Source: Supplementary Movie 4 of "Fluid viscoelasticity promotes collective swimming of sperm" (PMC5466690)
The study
The authors film bull (Bos taurus) sperm swimming in shallow microfluidic chambers (120 µm deep, kept at 38.5 °C) filled with fluids of different viscosity and elasticity, and compare how the sperm swim singly and near one another.

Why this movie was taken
It shows single-sperm swimming in standard medium (TALP), a low-viscosity Newtonian fluid with no added polymer, as the reference for thicker and elastic fluids. Single greyscale panel, no fluorescent marker; the paper's methods describe phase contrast with a 10X objective, with sperm swimming near a flat PDMS surface. A bovine sperm has a paddle-shaped head, about 10 µm long, 5 µm wide and 1 µm thick, and one flagellum 50-60 µm long. The file has 27 frames with no clock or scale bar. The paper gives two recording rates (about 18-20 or 180-190 frames per second) and does not say which was used here. Small bright specks in the background are not identified.

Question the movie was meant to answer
How do the head and flagellum of a single sperm move as it swims in standard medium?

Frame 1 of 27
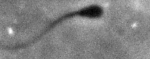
A single bull sperm is caught partway through a flagellar beat, its tail bent one way behind the head and the opposite way farther back, as expected of a bending wave. The compact, phase-dense head carries tightly packed chromatin. Its outline is about twice as long as wide, so its broad face is probably turned toward us, though rolling would change that. Behind it, the thicker proximal flagellum includes the mitochondrial midpiece. The tail thins and fades distally and leaves the view, so the tip's motion is hidden.

In mammalian sperm generally, ATP-powered dynein motors slide the axoneme's microtubule doublets. Because the doublets are anchored at the base and linked to one another, sliding becomes bending, and switching activity between opposite sides sends bends toward the tip. At this scale viscosity overwhelms inertia, so thrust comes from the slender tail meeting more drag sideways than lengthwise, and the head swings in reaction to the beat.

TALP resists the beat weakly and stores no elastic stress, which makes this cell the reference for thicker and elastic fluids. The curved tail fits active beating, but one frame cannot establish motion, wave direction or rolling. Later frames should show whether the head yaws, or narrows and broadens as it would if the cell rolled.

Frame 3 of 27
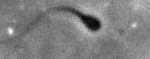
The flagellum is deepening a bend in its proximal region and passing it tailward, and the head is yawing in response. Across two frame steps the head turns nearly 40 degrees toward the inside of that bend, steadily in one direction. The crest ends up farther behind the neck, while the opposite distal bend slides back and largely leaves view. This supports base-to-tip propagation, which the first note could not establish.

Dynein activity biased to one side of the axoneme is probably sustaining the proximal bend. With no net external torque and negligible inertia, the head must rotate as the tail changes shape. The cell makes little forward progress here; the head moves mostly sideways.

The smooth sequence favours the faster recording rate, though at the slower one aliasing could mislead. The head stays broad, giving no clear sign of rolling. The tail beyond the crest fades, perhaps through faster sweeping or leaving focus.

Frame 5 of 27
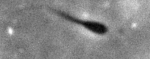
The sperm has passed the turning point of this half-beat. The proximal bend has travelled tailward, leaving the flagellum behind the neck nearly straight, and the head is now yawing back. The head barely turned at first while the proximal tail straightened, then swung back by roughly 15 degrees in the last frame step. A slight curve of opposite sense near the neck suggests the next bend is starting there, probably as dynein activity switches to the other side of the axoneme.

The head's front end also advances by about a third of a head length, mostly in that last step. Part of this comes from the swing and changing outline, so it is not a clean measure of net progress.

The head now looks narrower than before, a first hint of rolling, though a small tilt could do the same. The distal flagellum is almost lost; the older bend remains only as a faint crest far behind the head and cannot be followed to the tip.

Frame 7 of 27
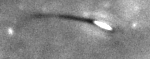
The sperm is rolling about its long axis, which turns its paddle-shaped head from broad face to nearly edge-on. The head narrows stepwise from about two-fifths of its length in width to about a quarter, supporting the roll hinted at earlier. It then turns from dark to bright, probably because light crosses about 5 µm of dense head edge-on instead of 1 µm, enough to reverse phase contrast. Tilt or defocus alone explains the narrowing less well; in other work on bovine sperm, such pulses of head brightness are used to mark rolls [PMC8387022]. The direction of roll, and whether it continues into a full turn, remain open.

The flagellum meanwhile flattens in projection. The small new bend near the neck fades, and by frame 7 the visible tail is almost straight, with only a slight curve of the opposite sense. A bend wave that still runs along the tail would look like this if its plane turned toward our line of sight with the head. The head's projected axis turns only modestly and its front advances about a quarter of a head length. A slightly non-planar beat probably supplies the rolling torque, as proposed for other mammalian sperm.

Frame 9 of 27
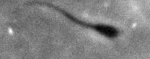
The sperm is turning its head from edge-on back to broad face, and probably onto the other face, because the bends on its tail reappear on the opposite side. A crest now lies about three head lengths behind the neck and runs tailward. It is where the small bend that began at the neck before the edge-on view should have arrived, yet it curves the other way. The older bend that did curve this way had already come that far in frame 6, so it would have had to stall. A half-roll, which carries the beat plane over and mirrors it in projection, explains this better than a rock back to the first face. It is an inference, as the faces themselves look alike.

The head goes from bright to dark in one frame step as it widens, supporting orientation as the cause of the brightness reversal. Behind the neck the flagellum curves opposite to the older crest, making an S, probably because dynein activity near the base has switched sides again. The head's axis turns slightly further, then swings back about 10 degrees as this new bend appears. Its front advances roughly a quarter of a head length. The distal tail fades, so its tip remains unresolved.

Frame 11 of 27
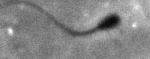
The sperm deepens the new bend behind its neck and starts moving it tailward, and the head yaws strongly toward the inside of it. The head turns roughly 45 degrees across two frame steps, faster in the second. The older, opposite bend slides about a head length (roughly 10 µm) toward the tip, so the flagellum carries two opposing bends travelling in the same direction. Sustained dynein activity on one side near the base would explain this deepening.

This swing repeats that of frames 1 to 3 as a mirror image: bend and head both turn to the other side. If the half-roll inferred from the last edge-on view is right, the cell is making the same stroke with its beat plane turned over, and a full beat takes about eight or nine frames. That gives roughly 20–24 beats per second at the faster recording rate, but just over 2 at the slower one. Without a half-roll, this would be only half a beat and the rate would be half as high.

The head stays dark and broad, so any roll is small here. Its front advances slightly, then stalls as it swings sideways. The distal flagellum is easier to see, but its tip remains out of view.

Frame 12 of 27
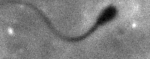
The sperm is still building the same bend, now close to its greatest depth, and the head keeps yawing toward its inside. The bend's total angle grows from roughly 65 to 100 degrees as the flagellum steepens on both sides of the crest. The crest slides about a third of a head length toward the tip, so the wave gains amplitude as it travels. Dynein on one side of the axoneme is probably still pulling, while the segment just behind the neck is less curved than the crest, perhaps because sliding there is about to reverse.

The head turns about 15 to 20 degrees, less than the 25 or so of the preceding step, which suggests the swing is nearing its limit. Its front moves mostly sideways and slips back by nearly a fifth of a head length, so this phase adds no forward progress; in a Newtonian fluid, net advance shows only over whole beats. The head stays dark and broad, giving no sign of rolling.

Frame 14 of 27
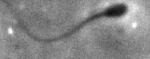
The sperm has passed the turning point of its swing: the deep bend runs tailward, the flagellum behind the neck straightens, and an opposite bend then appears there as the head yaws back. The head turns only about 10 degrees while the proximal tail straightens, then 20 to 25 degrees as the new curve forms. This order supports the earlier suggestion that sliding near the base was about to reverse, probably through dynein activity switching sides.

The older bend's crest moves a little over a head length tailward relative to the background, at a fairly steady pace, so the wave outruns the cell's advance. The neck moves forward about a third of a head length and also sideways, regaining ground after the stalled phase.

The cell is at the stage it reached in frame 5, but as a mirror image. If a half-roll between them turned the beat plane over, the beat takes about nine frames, or 20 to 21 per second at the faster recording rate. The head narrows slightly but stays dark, so renewed rolling is only a possibility.

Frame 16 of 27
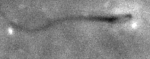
The sperm is rolling its head toward edge-on again, at about the stage of the beat it reached near frame 7. The head narrows a little at first, then in the last step shrinks to roughly a third of its length in width and its front part fades from dark to grey, a partial version of the earlier brightness reversal. Its return about nine frames later strengthens the roll reading and suggests that orientation is coupled to the beat. The tail shapes on either side of the last edge-on view were mirrored, so one half-roll per beat fits better than a rocking head.

The new bend meanwhile spreads from the neck into a long, shallow arc, while the older bend's crest travels about three-quarters of a head length tailward and the visible tail flattens. The head yaws about 10 degrees in the first step, then barely turns. Its front advances roughly a quarter of a head length, mostly early. A non-planar component of the dynein-driven beat probably supplies the roll, but the beat's depth cannot be measured here.

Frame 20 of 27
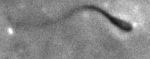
The sperm passes through edge-on, then rolls its head toward broad face while starting the next strong bend. The head first flashes fully bright, then darkens over three frame steps as it widens, keeping a bright core midway. This gradual return supports a changing optical path during rolling, though tilt or focus may add to the flash.

The flagellum is nearly straight during the flash, and its bends come back on the other side. The long arc of frame 16 is replaced, farther back, by a shallow bend of opposite sense that then travels tailward. An existing bend that keeps moving but changes sides again points to a half-roll, not a rock back. A new bend meanwhile appears behind the neck and deepens, and the head swings about 40 degrees toward its inside, speeding up, probably as dynein activity has switched sides near the base. The head's front moves sideways by over half a head length but barely advances.

Full brightness returns ten frames after frame 7, so the nine-frame estimate should be widened to nine to ten frames, or 18–21 beats per second at the faster recording rate, if each recurrence is a full beat.

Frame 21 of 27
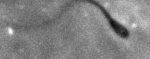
The sperm is still deepening the same bend, and its head keeps yawing toward the inside of it. The bend's total angle grows from roughly 75 to 95 degrees as the flagellum steepens on both sides of the crest, which shifts about a third of a head length tailward and now just reaches the edge of view. Dynein activity biased to one side of the axoneme is probably still driving the sliding behind this growth.

The head turns about 15 degrees, pivoting near the neck: its front swings sideways by about a third of a head length and slips back slightly, while the crest moves the opposite way. Such opposing motions fit a cell whose forces and torques must balance without inertia.

The head keeps broadening, to about three-quarters of its full width, and becomes more evenly dark, so the return from edge-on is well advanced but not complete. The bend's depth and growth match frame 12, nine frames earlier, in mirror image. That favours the shorter end of the nine-to-ten-frame estimate and fits a half-roll in between.

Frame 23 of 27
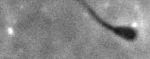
The sperm has passed the turning point of another swing: its proximal flagellum straightens, then curves the opposite way behind the neck as the head yaws back. The head turns only about 5 to 10 degrees during straightening, then roughly 15 to 20 degrees as the new curve forms. This repeats the order seen nine frames earlier, mirrored, and again fits dynein activity switching sides near the base. The older bend's crest leaves view, but the faint far limb of the flagellum beyond it stays visible and shifts tailward by roughly half a head length per frame, so the wave is still running toward the tip.

The head's front advances about a third of a head length, mostly in the last step, while the neck moves more sideways than forward. Part of that advance is the swing itself.

The head stays dark and about half as wide as long, whereas it was narrowing at this beat stage in frames 5 and 14. Rolling may therefore lag slightly behind a nine-frame beat, loosening the tight coupling suggested earlier.

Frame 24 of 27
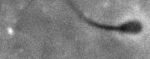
The sperm is deepening the bend it has just started behind the neck and spreading it tailward, while the head yaws about 20 degrees further toward the inside of that bend. The flagellum now leaves the head almost in line with it, then turns by roughly 50 degrees about a head length or more behind the neck. This fits continued dynein activity on the newly active side of the axoneme. The faint line farther back is probably the distal flagellum beyond the older bend; it keeps shifting tailward by about half a head length, though the crest itself stays hidden.

The neck and the head's front both advance by about a quarter of a head length. Because they move together, this is a better sign of real forward motion than earlier advances that were mostly swing.

The head remains about half as wide as long but pales slightly toward its front. That could precede another edge-on turn, though focus could also explain it. Its breadth again fits rolling that lags a nine-frame beat.

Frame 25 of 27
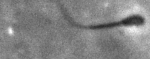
The sperm is passing its new bend tailward and deepening it, while the head yaws about 5 to 10 degrees further toward the bend's inside. The strongest curvature moves well over half a head length tailward relative to the background, and the total bend grows from about 50 to 80 degrees as the tail beyond it steepens. A long, nearly straight segment, in line with the head, now lies behind the neck. Dynein-driven sliding has probably shifted its bending action tailward, leaving little curvature near the base.

The head's front moves sideways by about a third of a head length but forward by only about a tenth, so the shared advance of the last step has slowed.

The head narrows from about half its length in width to nearer a third, staying dark, and one flank gains a bright border. This strengthens the case for another roll toward edge-on, though tilt or focus could contribute. Nine frames earlier it was narrower and paler, which again suggests rolling lags the nine-frame beat. The faint distal line has almost faded out at the far end of the view, as expected if the older bend is running off toward the tip.

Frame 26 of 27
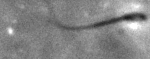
The sperm is rolling its head closer to edge-on while its bend runs tailward. The head narrows from about a third of its length in width to nearer a quarter. Its front half pales along one flank, next to a much brighter border, resembling the partial brightness reversal of frame 16 and strengthening the roll reading over tilt or focus alone.

The bend's crest travels about two-thirds of a head length tailward. The flagellum between neck and crest becomes longer and straighter, but the bend itself does not open: it still turns through roughly 80 to 85 degrees and grows sharper, with a steep, faint distal limb beyond it. The distal tail is therefore still bent in our plane while the head is nearly edge-on, as expected if its bending plane differs from the head's. The head and neck shift sideways together with little yaw, and the front advances only about a tenth of a head length. A slight opposite angle near the neck may be the next bend starting, as dynein activity switches sides, or just the head's edge-on profile.

Narrowing and paling both recur ten frames after frame 16, so the roll's lag behind the beat now looks less certain.

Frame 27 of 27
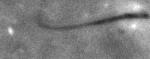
The sperm ends the movie with its head nearly edge-on, the older bend moving into the distal flagellum and an opposite bend probably starting at the neck. The head narrows to roughly a fifth of its length, so the roll continues. It stays mostly dark, however, with a paler middle. Ten frames after an earlier full flash, this suggests that head angle alone does not set the brightness; tilt or focus matters too, or the roll still varies against the beat.

The lowest part of the arc shifts about two-thirds of a head length tailward, and the bend tightens into a sharp turn of about 90 degrees between a long straight segment and a steep distal limb. In frames 7 and 17 the visible tail was nearly straight when the head was edge-on; here the distal part is not, so the beat is probably non-planar, with the distal plane out of step with the head. The tail now meets the head at a clearer opposite angle of about 15 degrees, fitting dynein activity switching sides near the base. The head yaws only slightly and advances about a tenth of its length. The movie stops before showing whether the bends change sides again, as they did after the last two edge-on views.

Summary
A bull sperm swims by sending bends along its flagellum from neck toward tip. Dynein sliding, probably switching sides near the base, makes these bends; viscous drag turns them into thrust while the head swings in reaction. Deep bends and large head swings occur in frames 1–3, 9–12 and 18–21. After each, the proximal tail straightens and an opposite bend appears (frames 5, 14, 23). The head turns edge-on near frames 7, 16–18 and 26–27. Over the movie its front advances about two head lengths, roughly 20 µm. That is about 0.14 s and 140–150 µm/s at the faster recording rate, or 1.4 s and 15 µm/s at the slower. The faster is much likelier: in the paper's wide-field movie of the same medium, steadily swimming cells move about a quarter to a third of a head length per frame, several times this cell's step.

Similar events recur every 9–10 frames, each time as a mirror image; the tail's shape best matches its own reverse nine frames later. Across both completed edge-on views, a bend already on the tail keeps its tailward progress but changes sides. That is what a half-roll would do, and without one a bend would have to stall or move headward. So 9–10 frames is probably a full beat, with the beat plane turned over once per beat.

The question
The sperm swims with base-to-tip bends (frames 1–3, 9–12, 24–27), its head yawing by up to about 45 degrees in two frame steps and swinging from side to side (frames 1, 9, 16, 23, 27), and it rolls (frames 7, 17, 27). The authors' legend also calls this rolling motility. By contrast, in their two slithering clips, in viscous and viscoelastic fluid, the head stays broad and dark throughout. At the faster recording rate the beat is probably 18–21 per second, with about one half-roll per beat; if the bends did not really change sides, it would be half that. Bull sperm swimming away from surfaces have been reported at about 94 µm/s net, with a beat-cross frequency near 19 Hz and rotating heads [PMC4667638]. The distal tail often fades or leaves view, so tip motion and full waveform are unresolved, and one cell over two or three beats cannot show what is typical.

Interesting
1. The cell probably makes a half-roll with each beat. Edge-on views recur about ten frames apart, and bends change sides across frames 6–8 and 16–19. In other work on bovine sperm, each roll is modelled as reversing the side of the beat's asymmetry, which lets an asymmetric beat swim straight [PMC8387022]. Whether successive half-rolls go the same way is unknown; in mouse sperm they alternate [PMC6023239]. Confidence: high for rolling, moderate for a half-roll per beat, low for direction. Test: high-speed 3D holographic tracking, or a mark on one head face.

2. The edge-on view varies: a full flash in frames 7 and 17 with a nearly straight tail, but a mostly dark head in 27 with a sharp distal bend still in view. The wide-field movie shows many narrow, bright heads, so brightness does go with an edge-on head, but tilt or height near the wall may modify it. The distal beat plane may also be twisted relative to the head. Confidence: low, as focus could explain the brightness. Test: through-focus imaging with fixed heads at known angles, and 3D tracing of the whole flagellum.

3. Advance seems intermittent, stalling or slipping back as bends deepen (frames 11–12, 20–21) and resuming as the next forms (frames 23–24). Thrust may therefore vary within the beat. Confidence: moderate for head motion, low for thrust. Test: track neck and whole flagellum over many beats and compare with resistive-force calculations.

